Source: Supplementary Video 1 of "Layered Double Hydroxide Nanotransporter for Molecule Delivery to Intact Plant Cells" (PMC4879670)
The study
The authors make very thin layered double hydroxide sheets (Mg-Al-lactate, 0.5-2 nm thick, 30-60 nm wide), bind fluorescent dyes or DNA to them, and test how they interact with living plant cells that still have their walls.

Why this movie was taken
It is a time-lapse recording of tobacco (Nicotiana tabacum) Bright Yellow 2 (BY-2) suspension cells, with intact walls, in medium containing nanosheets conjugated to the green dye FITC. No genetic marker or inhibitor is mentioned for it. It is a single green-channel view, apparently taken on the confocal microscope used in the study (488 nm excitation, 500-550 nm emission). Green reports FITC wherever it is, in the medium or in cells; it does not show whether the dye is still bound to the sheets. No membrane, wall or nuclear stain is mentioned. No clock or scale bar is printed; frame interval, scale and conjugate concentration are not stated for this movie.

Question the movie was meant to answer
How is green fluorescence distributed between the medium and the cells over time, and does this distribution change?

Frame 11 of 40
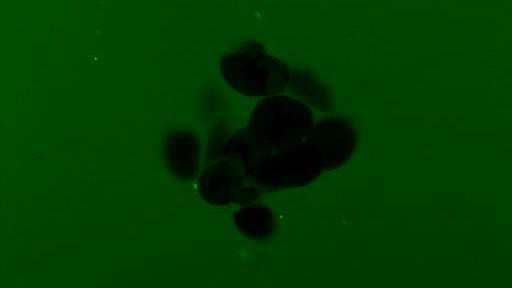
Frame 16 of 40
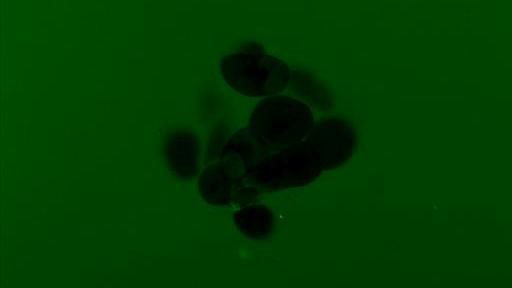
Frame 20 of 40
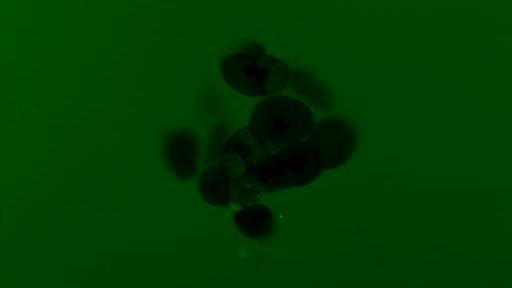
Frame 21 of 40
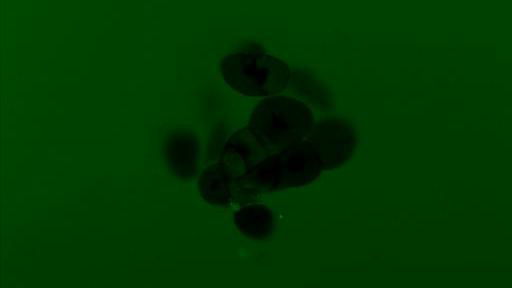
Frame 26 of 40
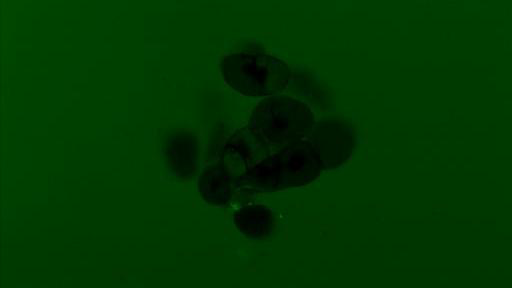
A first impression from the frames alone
FITC haze fills a vacuole-like volume while nucleus-like cores, thin lines and rims stay dark. Frames: the haze spreads over most of each cell's area, while compact cores, lines between or from them, and thin rims stay dark to the end. Knowledge: suspension-cultured tobacco cells usually have a large vacuole folded around a nucleus held by cytoplasmic strands, and acidity dims FITC. Inference: this looks like a negative image of nucleus and cytoplasm, with dye in the vacuole. That is unexpected if sheets deliver cargo to cytosol or nucleus. It could mean that dye released from the sheets, or entering without them, is moved into the vacuole by anion transport, or that endocytic cargo ends there. Because acid should quench FITC, the true vacuolar amount could exceed what is seen.

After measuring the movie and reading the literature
Green dye fills vacuole-like space; nucleus-like cores stay dark
In six of seven in-focus tobacco cells, green dye offered on mineral nanosheets slowly lights up most of the cell but leaves a compact nucleus-like spot dimmer, so the dye is probably in the vacuole rather than the cytosol the authors named, although no marker in the movie proves it.

The decisive tests are missing: this movie has no vacuole or nucleus marker, no z-stack and no free-dye control, so where the dye sits is inferred and how it got there is untested.

What is seen is solid. A vacuolate tobacco cell is mostly vacuole, with the nucleus in a pocket of cytoplasm and strands running outward. Green signal appears as a negative image of that layout in 6 of 7 sharply seen cells, where the darkest core ends at 0.01 to 0.49 of the cell median. Two cores sit on either side of a dark bar in the elongated body, like sister cells. The seventh sharp body, a bright oval, has no core, and three blurred bodies are uninformative. The big, top, central and lower cores brighten too, the lower one erratically, so "dark to the end" holds strictly only for the elongated pair. Dark rims appear between adjoining cells but not at the one free edge tested.

Simple artefacts do not explain it. Cells begin almost black while the medium is brightest, haze rises as medium falls, position is stable within 0.2 px, edges do not blur, and the codec step at frame 21 does not step the haze.

I favour the vacuole, at about 80%. The best support is the paper's own Fig. 3A: green fills a large space, leaves a pocket where bright field shows a granular nucleus-like body, and is inset from the FM4-64 line. The authors call the signal cytosolic and I found no mention of vacuoles. On the other side, acid should dim FITC, root-tip cells in Fig. 4 show dye around dark round areas, and a later paper says this conjugate gathers at the nucleus. The claim is for these six cells, not all plant cells.

The route is open. The dye was used in excess over sheets with a single centrifugation described, so free FITC is possible, though the authors report it as impermeable. Fluorescein is known to reach plant vacuoles by anion transporters, but undiminished uptake at 4 °C and with endocytosis inhibitors is awkward for active pumping and argues against endocytosis.

So the pattern is already pictured in the paper and vacuolar fluorescein is known; what is left is a corrective reading. It suggests whole-cell brightness is a poor measure of cytosolic delivery here. Tonoplast and nuclear markers with separately labelled sheets would settle it.

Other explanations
1. Cytosolic dye, as the paper says: about 11%. For: authors' wording; Fig. 4 root-tip cells; cores do brighten in some cells. Against: core and strand exclusion in 6 of 7 sharp cells, Fig. 3A pocket. Needs dye still on sheets too big for nuclear pores, in cytoplasm-rich cells.
2. Out-of-focus medium light as main cause: about 5%. For: an NA 0.3 objective was one of two used; blurred bodies are probably affected. Against: near 0 at start when medium is brightest, haze rises as medium falls, no drift or edge blur. A z-stack is missing.
3. Dead or leaky cells: about 4%. For: Fig. 3A marks a damaged cell; viability was not imaged in this movie. Against: leakage would be expected to stain cytoplasm and nucleus.
4. Cores are starch, oil or plastid clusters, not nuclei: possible in any one cell; one core per cell and the Fig. 3A bright-field match favour nuclei. This leaves the vacuolar reading of the haze standing.
5. Within the vacuolar reading (not separable): free or released FITC crossing both membranes, sheets dissolving in acid sap, or endocytic delivery (least favoured by).

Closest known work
Nearest opened: PMC6963288: fluorescein and carboxyfluorescein enter plant vacuoles by probenecid-sensitive anion transporters. Same dye family and destination; differs: onion epidermis, no nanosheets, carboxyfluorescein loaded as diacetate.
PMC4879670 (source, opened): same pattern pictured in Fig. 3A, called cytosol.
PMC1190192 (opened by excerpts): nuclear pouch and strands in tobacco suspension-cell vacuoles; no dye uptake.
PMC8830088 (opened by excerpts): same conjugate in BY-2, says FITC gathers at the nucleus in 15 min; conflicts with this movie; its figure was not viewed.
PMC10165820 (keyword search only): LDH-dsRNA, no match for vacuole, cytosol, FITC or Cy3.
PMC3188558 (abstract only): labile dye from nanoparticles misleads on uptake and location.
Lead from memory, unchecked: Serag and colleagues, about 2011, FITC-nanotubes in plant vacuoles; not returned by checks.
Left as new: only the vacuolar reading of this LDH-FITC pattern in BY-2.

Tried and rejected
Rejected as main cause: drift, defocus, codec step, static medium light. Came out against the first reader: no rim at the one free edge tested; no core in the oval or the three blurred bodies; cores not fully dark to the end in the big, top, central and lower cells. Came out against the paper's text in this clip: cells do not clearly exceed medium. Eight searches found no report of vacuolar dye with LDH in BY-2; they cover titles and abstracts in open papers only. Not runnable: tonoplast or nuclear marker, z-stack, free FITC, probenecid, alkalinisation.

